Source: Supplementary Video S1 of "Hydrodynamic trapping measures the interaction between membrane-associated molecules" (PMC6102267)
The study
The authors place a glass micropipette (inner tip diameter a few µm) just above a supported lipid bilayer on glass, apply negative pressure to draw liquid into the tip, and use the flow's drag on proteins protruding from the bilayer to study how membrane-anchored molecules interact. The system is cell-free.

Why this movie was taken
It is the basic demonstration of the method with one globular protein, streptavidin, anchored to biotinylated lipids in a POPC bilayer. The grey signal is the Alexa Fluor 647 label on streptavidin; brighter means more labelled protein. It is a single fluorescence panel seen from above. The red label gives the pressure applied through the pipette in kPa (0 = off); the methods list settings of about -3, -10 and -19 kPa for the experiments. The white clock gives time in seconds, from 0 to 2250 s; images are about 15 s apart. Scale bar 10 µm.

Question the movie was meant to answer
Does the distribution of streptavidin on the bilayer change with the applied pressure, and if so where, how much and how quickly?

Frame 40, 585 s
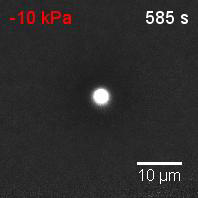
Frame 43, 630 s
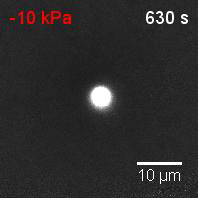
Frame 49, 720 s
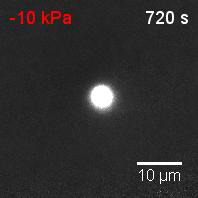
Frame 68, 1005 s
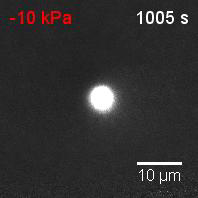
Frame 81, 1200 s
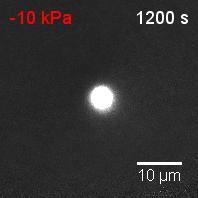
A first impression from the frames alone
The -10 kPa patch looks wider than simple scaling of the -3 kPa profile would give, and local repulsion alone may not explain it. Seen: the saturated disc reaches about 5.7-5.9 µm across, whereas the -3 kPa patch is visibly only about 3.5-4 µm wide. Established: in a dilute layer at balance, the logarithm of enrichment should scale with drag, and drag with pressure. Inference: if the disc edge is roughly five- to sixfold enriched (display saturation over resting grey, assuming linearity), the same radius at -3 kPa should be about 1.6-1.7-fold enriched; by eye it looks much closer to rest. Repulsion at fixed drag lowers density at each radius, so it should narrow a fixed-brightness contour, unlike the half-width. This corrects the notes' suggestion that crowding would widen the disc. Drag may rise faster than pressure because the tip moves closer, the dense layer or bilayer may alter local flow, or blur and glare from a very bright core may spread the edge.

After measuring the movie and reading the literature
Wide protein patch largely fits drag and crowding
In this one recording the streptavidin patch looks far too wide at strong suction mainly because the display has a grey background offset and clips at white; once corrected, its width is about what the pressure ratio and ordinary crowding predict.

Suction through the pipette drags streptavidin towards a point below the tip. In a dilute layer at balance, log enrichment should rise in proportion to drag, and drag to pressure. The first reader thought the -10 kPa patch too wide for this rule. The evidence here is one trap in one movie.

The wide look is seen. A contour at grey 150 is 2.56 µm across at -3 kPa, 5.79 µm at -10 kPa and 2.51 µm back at -3 kPa. The core is clipped at white.

The inference fails on calibration. The reader took white over resting grey as enrichment. Matching the movie to the paper's unsaturated profiles shows a display offset of about 20-22 grey levels, so white is about elevenfold. The offset also hides enrichment at -3 kPa: at 2.55 µm it is 2.14-fold although it looks nearly dark.

With the offset removed, the log-enrichment ratio is 2.97-3.34 from 2.55 to 4.33 µm against the second -3 kPa period. Stated pressures give 3.23, with tolerance about 2.8-3.7. All 27 frames from 55 to 81 gave 3.05-3.54 at three radii. Zero offset would give about 4.

Some measurements lean the other way. Against the first -3 kPa period the ratio reaches 3.63. Correcting for crowding raises it to 3.2-3.7, and to 3.74 at the lowest offset. An extra 15% of drag is therefore not excluded. Quadrants are uneven.

A second test used Fig 2B alone, with no movie offset. Drag energy from the -3 kPa curve, multiplied by 3.23, with the paper's drag area, disk radius and shielding, predicted the -10 kPa profile within 5% at seven of eight radii: 45.6-fold at the centre (45.8 read) and 9.7 at 2.5 µm (9.7 read). At 3.2 µm it gave 4.8 against 4.2. A drag ratio of 4.2 would give 14.8-fold at 2.5 µm, which is rejected; 2.85 to 3.7 give 7.9 to 12.1. The central match shifts by roughly 10-15% with starting density or disk radius. Points were read by eye, and the authors' parameters probably include this trap.

Blur of 0.5 µm moves the elevenfold contour only 0.07 µm but lifts the 3 µm value from 5.26 to 6.14, so it may colour the tail. Flow, tip height and point-spread function could not be measured, so the cause is inferred.

The paper's Fig S2B puts 19 streptavidin trappings on essentially one curve, the check the reader asked for. S2 and S3 cannot test scaling. The reader was right that repulsion pulls a fixed-brightness contour inward. The large excess width is a display artefact; nothing new remains.

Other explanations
1) Drag rises somewhat more than nominal pressure (tip moved, or true pressures at the edge of tolerance): up to about 15% fits the movie tail (ratios to 3.74) and is not excluded; Fig 2B-only gives 2.93-3.33, against. About 8% as a real more-than-proportional drag. 2) Blur or glare: sigma 0.25 µm moves the 11-fold contour 2.40 to 2.42 µm, 0.5 µm to 2.47 µm, but at r = 3 µm raises 5.26 to 5.52 or 6.14-fold; cannot make the gross width, may contribute to the small tail excess; about 3% as main cause. No long-range glare test was possible. 3) Dense layer altering local flow beyond known shielding: not required; 2%. The reader is right that repulsion pulls a fixed-brightness contour inward while widening the half-width (1.30 to 1.73 µm in Fig 2B).

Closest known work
PMC6102267 (opened): the same trap, plotted unsaturated, and explained by drag, crowding and shielding. Nothing is left as new. PMC11066866 (abstract only, a check, not opened): membrane-protein enrichment by electrophoresis with a force model; different driving force. The earlier Jönsson trapping and shielding papers it cites were not found in the search and not opened.

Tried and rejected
Zero display offset gives a false excess. Radii beyond about 4.4 µm rejected: background shifts by 1-2 grey levels and the ratio drifts below 2 for the second -3 kPa period while staying near 3.3-3.6 for the first. Quadrants are lopsided and centre-dependent, only partly cured by a common centre. Blur does not explain the gross width. S3 scaling test rejected: saturated core, no resting level.

